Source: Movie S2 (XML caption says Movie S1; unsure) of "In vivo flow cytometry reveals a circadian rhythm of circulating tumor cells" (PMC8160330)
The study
The authors use fluorescence in vivo flow cytometry to count GFP-labelled human prostate cancer cells (PC3) in an ear artery of anaesthetised nude mice bearing prostate tumours. A 488-nm laser shaped into a thin light sheet crosses the artery, and a photomultiplier records fluorescence from passing cells.

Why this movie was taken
It is an in vitro simulation of the measurement, not a live mouse. A syringe pump drives cells through a glass capillary at about the flow rate of a mouse ear artery (about 10 mm/s). One movie simulates a single tumour cell, the other a cluster; which is shown here is not certain. The cell line in the capillary is not stated. Single greyscale view; the blue line labelled "Laser" marks the laser position. Scale bar 20 µm. Frame interval and real time are not stated.

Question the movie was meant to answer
What passes the laser line, and what signal does it produce?

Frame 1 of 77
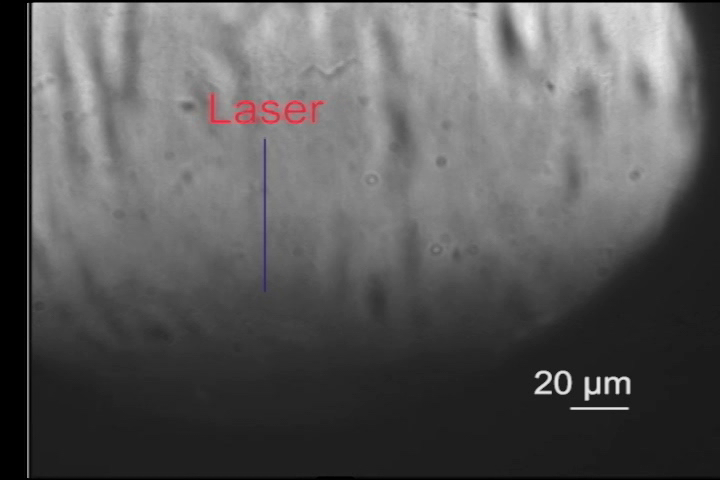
The system is a stand-in for tumour cells travelling in blood: suspended cells are pushed through a glass capillary at about the speed of flow in a mouse ear artery. In the animal, PC3 cells that leave a prostate tumour can enter the circulation alone or as clusters still held together by cell-cell adhesion. Clusters are rarer, but in other work they seed metastases more efficiently, so telling the two apart matters. In the measurement, GFP inside a cell fluoresces only while the cell is within the 488-nm sheet. A lone cell should therefore give one brief pulse, and a cluster a longer, larger or multi-peaked one. At 10 mm/s, a cell 15–20 µm wide would cross a thin sheet in roughly 2 ms.

At this moment the detection zone appears empty. No rounded body of tumour-cell size, and no aggregate, lies on the laser line, so no cell-derived pulse would be expected yet. The small rings and specks, only a few micrometres across, are too small for whole PC3 cells and are probably debris. The blurred, elongated dark patches are probably out-of-focus features of the capillary wall, though one frame cannot exclude suspended material; whether they move will decide.

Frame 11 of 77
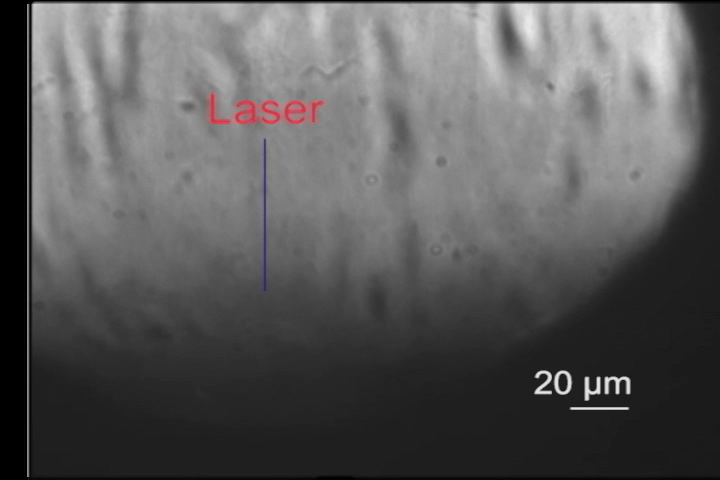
No cell or cluster has visibly reached the laser line, so the detection zone still appears empty and no cell-derived GFP pulse would be expected from what is seen here. The dark patches, rings and specks all hold their positions. In fluid moving at about 10 mm/s, suspended material would be swept away, so this supports the earlier guess that the patches belong to the capillary wall or the optics. The small rings and specks are likewise stuck in place rather than carried by the flow.

The emptiness probably reflects a sparse suspension, which also suits the real problem: circulating tumour cells are rare, and the detector mostly records background between them. It does not prove that nothing passed. At that speed a cell would cross the roughly 230 µm of visible capillary in about 23 ms, and with the frame interval unknown it could slip between exposures.

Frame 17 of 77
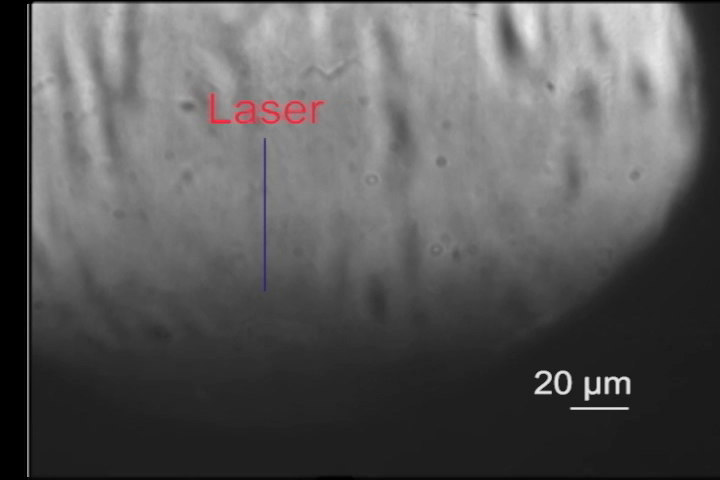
No cell or cluster appears in the capillary over this interval, so the laser line stays unoccupied and the detector would be expected to record only background. Every patch, ring and speck keeps its position, including the small ones close to the line, which strengthens the reading that they are fixed to the glass or optics rather than carried in the fluid. Being stationary, any of them that scattered or fluoresced would probably add a steady offset, not the brief pulse that a GFP-filled cell makes by entering and leaving the sheet.

The stillness says nothing about flow itself: clear medium carries no visible marker, so the fluid could be moving at full speed or not at all. Still probably waiting for a sparse cell to arrive, the movie does not yet show whether it simulates a single cell or a cluster.

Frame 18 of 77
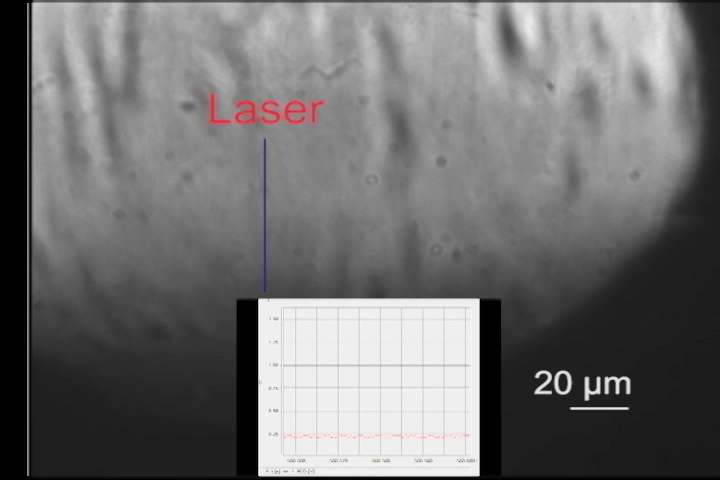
No GFP-bearing cell is crossing the light sheet in the stretch of detector signal now shown: the inset, probably the photomultiplier output, stays flat just below 0.25 with only slight jitter and no pulse. The capillary around the laser line also still contains no cell-sized body, so image and trace agree, although nothing shows that they are exactly synchronised. At the edge of the illuminated field, more than 140 µm from the line, a faint patch of extra light has appeared that was absent one frame earlier. It is probably light scattered by a body arriving there, but it is too far from the sheet to contribute fluorescence.

This supports the earlier expectation of background only. The level is not zero, probably because of detector offset, stray or scattered light, and weak fluorescence from the medium or glass; the trace cannot separate these. A passing cell must rise clearly above this level to be counted, which depends on how much GFP it carries.

The time labels are barely legible, but if they step by about 10 ms, a roughly 2 ms single-cell transit would appear as a narrow spike. This trace could therefore reveal a cell that slips between camera exposures.

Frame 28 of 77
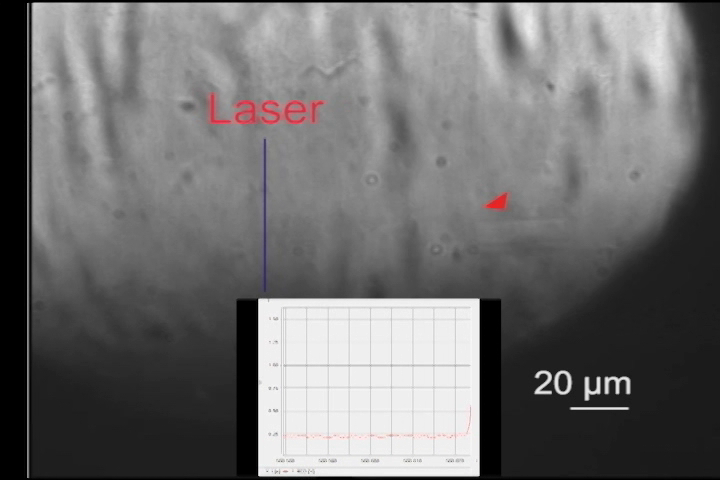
A suspended body, probably a tumour cell or small cluster, is now being carried along the capillary toward the laser, giving clear evidence of flow. A faint streak, marked by the arrowhead, enters from the far edge, where the extra light first appeared, and advances between the stationary specks. It is about 30 µm long and 14 µm across including its bright rim, and its length along the flow probably includes motion blur, so it cannot yet be called a single cell or a cluster. Because it appears at successive positions, my earlier worry that a cell would slip between exposures looks less likely here.

The detector signal has begun a steep rise, from about 0.25 to 0.55, as expected when GFP enters the excitation sheet. Yet the streak's leading end is still roughly 80 µm short of the marked line, about 8 ms of travel at 10 mm/s. The trace may run ahead of the images, or the line may only approximate the sheet; another, unseen fluorescent body cannot be excluded. The pulse's peak and width are not yet known.

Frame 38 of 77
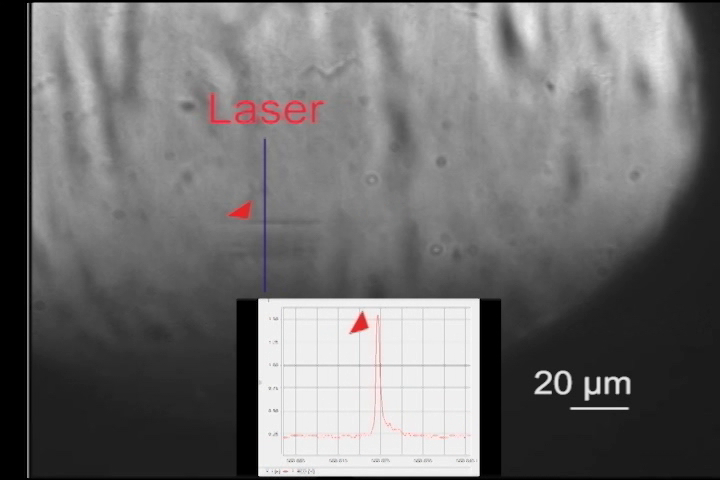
The suspended body, most likely a single tumour cell, has now reached the light sheet: its streak straddles the laser line as the detector shows one sharp peak, about 1.5 over a background near 0.23. This is the expected GFP pulse, rising as the cell enters the sheet and falling as it leaves.

The body advances evenly, roughly 22 µm per new position, so that much motion blur could account for most of its 35 µm length, leaving something about 13 µm across, as its width also suggests. The time labels, legible in this interval, step by 10 ms, so the pulse is about 1 ms wide at half height, or some 11 µm at 10 mm/s. Both favour one cell, though a compact cluster could merge into one peak. The weak trailing shoulder, with two small bumps within 6 ms, could be dim attached material, a second faint body or detector response.

The early rise I puzzled over was this same pulse: both fall near 566.62 s on the detector's own clock. The trace stayed frozen while the cell advanced, and the new display already runs some 20 ms past the peak while the cell still lies on the line, so the two displays are not synchronised.

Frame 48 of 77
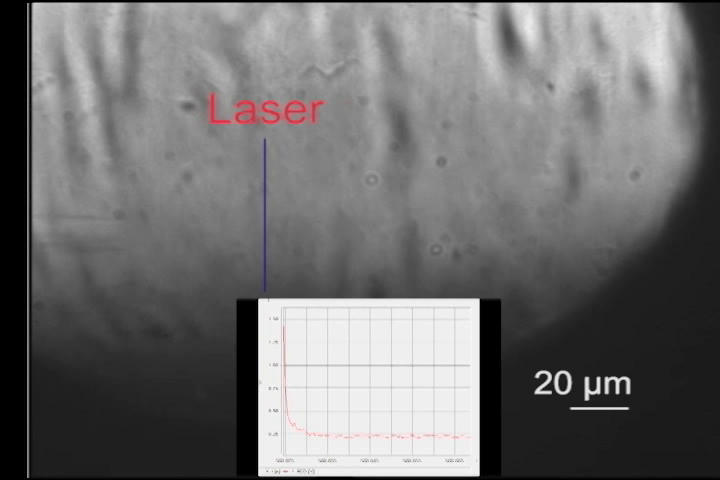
The cell has left the light sheet and is being swept downstream, so its GFP is no longer excited and the detector is back at background, near 0.23. The streak moves from the laser line to the far edge of the view in even steps of about 20 µm, keeping its lane, length and width. That is expected of a body carried passively in laminar flow. It neither splits nor sheds a visible partner, which favours a single cell, although a tightly bound cluster would also stay whole.

The trace after the pulse shows only a short decaying shoulder and then about 35 ms of flat background. If flow is near 10 mm/s, no second detectable GFP cell crossed within roughly 350 µm behind the first. No trailing body is visible either, so the shoulder is more probably detector response or out-of-focus, dim material than a second cell.

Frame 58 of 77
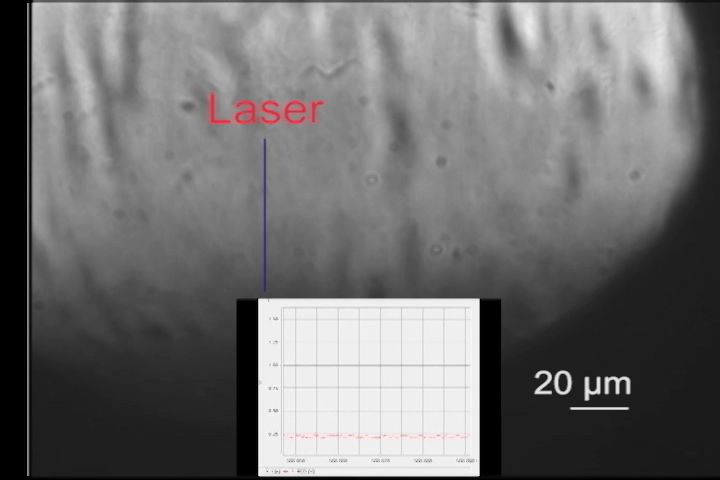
The cell has left the visible capillary and nothing follows it, so the system is back to cell-free medium passing the light sheet. The streak's last trace at the far edge is gone soon after the previous frame, and no other cell-sized body appears in its lane or elsewhere.

The detector agrees: its display held the old pulse for a while after the cell had gone, then switched to a stretch that is flat near 0.23, the same level as before the pulse. The cell therefore left no detectable GFP in the beam, as it might have by sticking to the glass or shedding fluorescent material there.

This stretch spans about 43 ms, but its first half repeats the end of the previous display, so only some 22 ms are new. Together they leave the beam without another detectable cell for about 65 ms after the pulse, or roughly 650 µm of fluid at 10 mm/s. One isolated body and one main peak so far fit the single-cell version better than the cluster version, but a compact or unevenly labelled cluster remains possible.

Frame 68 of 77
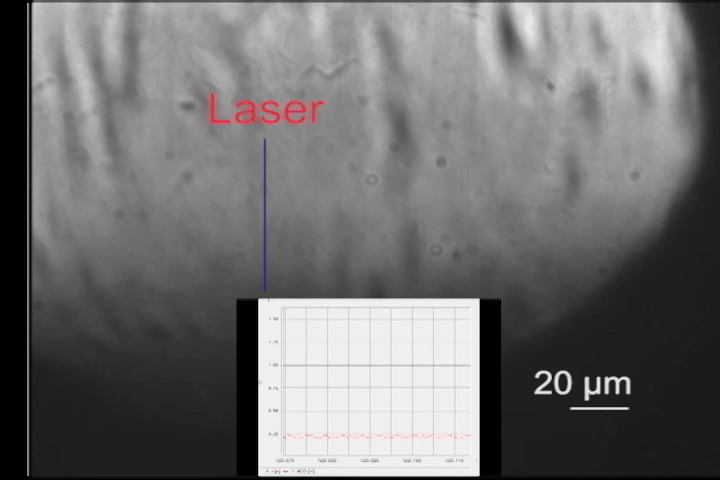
The capillary stays free of visible cells and the light sheet meets only medium, so the detector records background. No new streak enters, and the trace, after holding its earlier stretch for most of the interval, moves on to later time labels at the same flat level near 0.23.

The labels now read clearly enough to show that the new stretch overlaps the previous one by about half, adding some 22 ms. In all, no GFP-bright cell crosses the sheet for nearly 90 ms after the pulse, almost 0.9 mm of fluid at 10 mm/s. The steady baseline also gives no hint of GFP leaking into the medium or of cell material left on the glass in the beam, though weak fluorescence could hide in the jitter.

The lasting gap behind the first body further supports an isolated passage, but it cannot tell whether that body was one cell or a compact cluster.

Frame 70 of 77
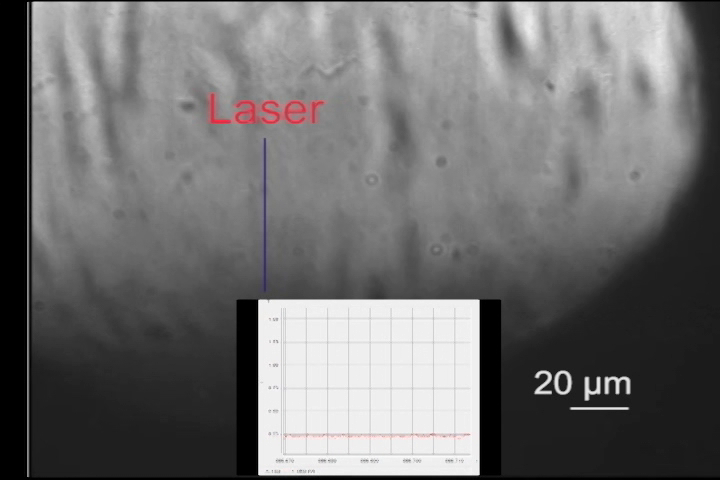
The system does not visibly change: no cell enters the capillary, and the light sheet still meets only medium. The detector display is refreshed but again shows a flat line just under 0.25 with no pulse, as expected when no GFP-bright cell is being excited. The line sits within about 0.01 of the previous stretch, too small a difference to suggest GFP release or cell material collecting in the beam.

The final digits of the time labels look the same as before, so this may be the same stretch redrawn rather than new observation time. I would therefore not count it as further evidence of a cell-free gap. The images themselves do still show nothing following the first body, which remains most simply explained as a single cell, with a compact cluster not excluded. Without a moving cell as a tracer, these frames cannot show whether the medium is still flowing.

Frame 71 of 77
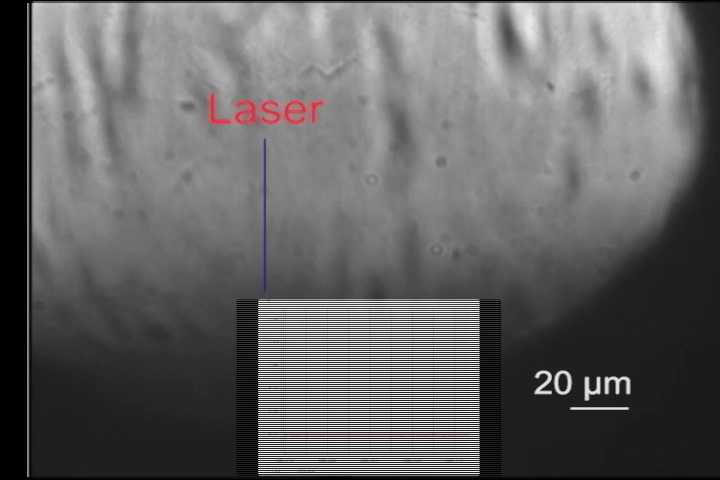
The system does not visibly change: no cell enters the capillary or crosses the light sheet, and only the stationary specks and wall features remain around the laser line. The detector display breaks into stripes at this moment, probably because the inset clip is ending or being switched, so this is not a burst of signal. The flat line still faintly visible through the stripes sits at the same background level, with no sign of a GFP pulse.

Because the trace cannot be read properly here, it adds no new evidence about undetected cells. The movie's biological content therefore still rests on the one earlier passage: a single compact body that gave one main fluorescence peak as it crossed the sheet, most simply a lone tumour cell, with a tight cluster not excluded.

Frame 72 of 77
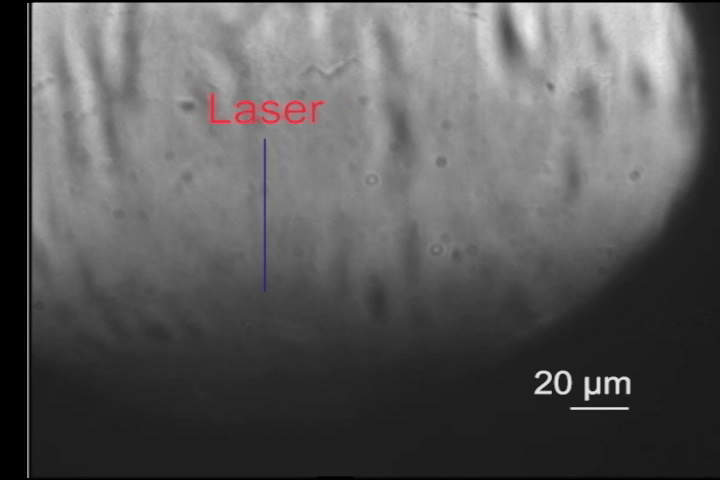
The system does not visibly change: no cell is in the capillary or crossing the light sheet, and only the detector display has gone. With the trace removed, there is no longer any readout of GFP excitation, so a cell passing between camera exposures would now go unnoticed.

The dark elongated patch uncovered again, upstream of the laser line on the side from which the cell came, is not a newly arrived cell or cluster. The same patch lay there before the display appeared, with the same shape, and stayed in place through the whole passage of the cell, when a suspended body would have been swept away. It therefore probably belongs to the capillary wall or optics like the other fixed patches. The uncovered strip holds no cell-sized body stuck to the glass, although it is dim enough to hide a faint one. While the display was up, the capillary could be called empty only in the part it left uncovered.

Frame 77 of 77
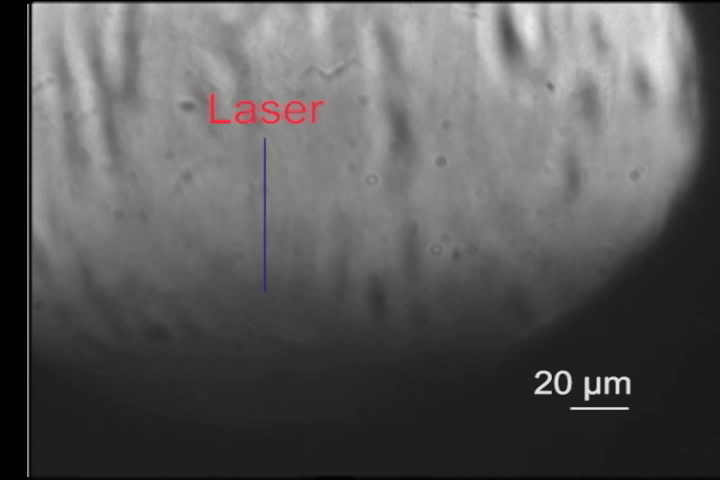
The system does not visibly change before the movie ends: no cell enters the capillary, and none sits on or drifts past the laser line. The dark patch uncovered when the display vanished holds its position in every frame here, which supports reading it as part of the capillary wall or optics rather than a stuck or arriving cell. With no detector trace, these frames cannot exclude a cell too faint or too fast for the camera.

The movie's answer therefore rests on one passage: a compact body about 13 µm wide crossed the laser line, and the detector gave one sharp peak, presumably its GFP fluorescence, before returning to background. That fits a lone tumour cell best, but one event cannot exclude a tight cluster. Nor does it show how pulse shape varies with cell size, GFP content or flow speed, which counting in an artery would depend on.

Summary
A pump pushes tumour-type cells through a glass capillary at about ear-artery speed, and GFP should fluoresce only while a cell is inside the 488-nm sheet. The frame interval is unknown, so I give frames. Through frame 17 no cell is visible; in frame 18 faint scattered light at the upstream edge gives the first sign of one, while the detector, just shown, is flat just under 0.25. By frame 28 one body is advancing, and the signal display has started to rise while the body is still about 80 µm short of the line. It straddles the line around frame 38, with one sharp peak of about 1.5. By frame 48 it has reached the downstream edge, and the trace has fallen through a weak shoulder to about 0.23. From frame 53 no body is visible and the baseline stays flat; the display is gone by frame 72. The body moved evenly, about 22 µm per new position, which at 10 mm/s would mean about 2 ms between images. The detector stretches overlap by half, and image and trace are not synchronised. The specks and dark patches never moved, so they probably belong to the glass or optics.

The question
One compact body, most probably a lone tumour cell, passes the laser line and is accompanied by one sharp fluorescence peak, over six times background, with a weak trailing shoulder. The detector's time labels step by 10 ms, so the peak is about 1 ms wide, fitting a body some 11–14 µm across at 10 mm/s. Frames 28, 38 and 48 show the approach, crossing and exit; frames 18 and 70 show background. The paper's other movie supports the single-cell reading: there a body more than 40 µm across, with several internal bands, crosses and gives a jagged pulse roughly three times broader in display divisions. That one looks like the cluster and this one the single cell, whatever the file order suggests. Motion blur still hides internal boundaries, so two tightly joined small cells cannot be fully excluded. GFP is inferred from the detector, and the loose synchrony weakens the pairing of image and pulse.

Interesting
1. The peak falls into a shoulder of two small bumps lasting about 6 ms, equal to some 60 µm of flow. A dim attached fragment or trailing membrane could cause it, but the very different body in the other movie also gives a small trailing bump, which points toward detector or optical response. I have low confidence in a cellular cause. Fluorescent beads of cell size should reproduce a detector tail; sharper, shorter-exposure images would reveal attached material.

2. The cell keeps its lane and apparent width, suggesting passive transport without visible tumbling or breakup. I am moderately sure, though blur could hide deformation. Because speed usually varies across a vessel, pulse width may mix cell size with lane. Measuring lane, speed and pulse width for many cells would test this.

3. The baseline recovers after passage and stays flat for over 80 ms, suggesting that little GFP or cell material stayed in the beam. I am moderately sure for this one event, but flowing medium would remove leaked GFP. Viability staining and fluorescence of the collected medium, before and after pumping, would test for damage.

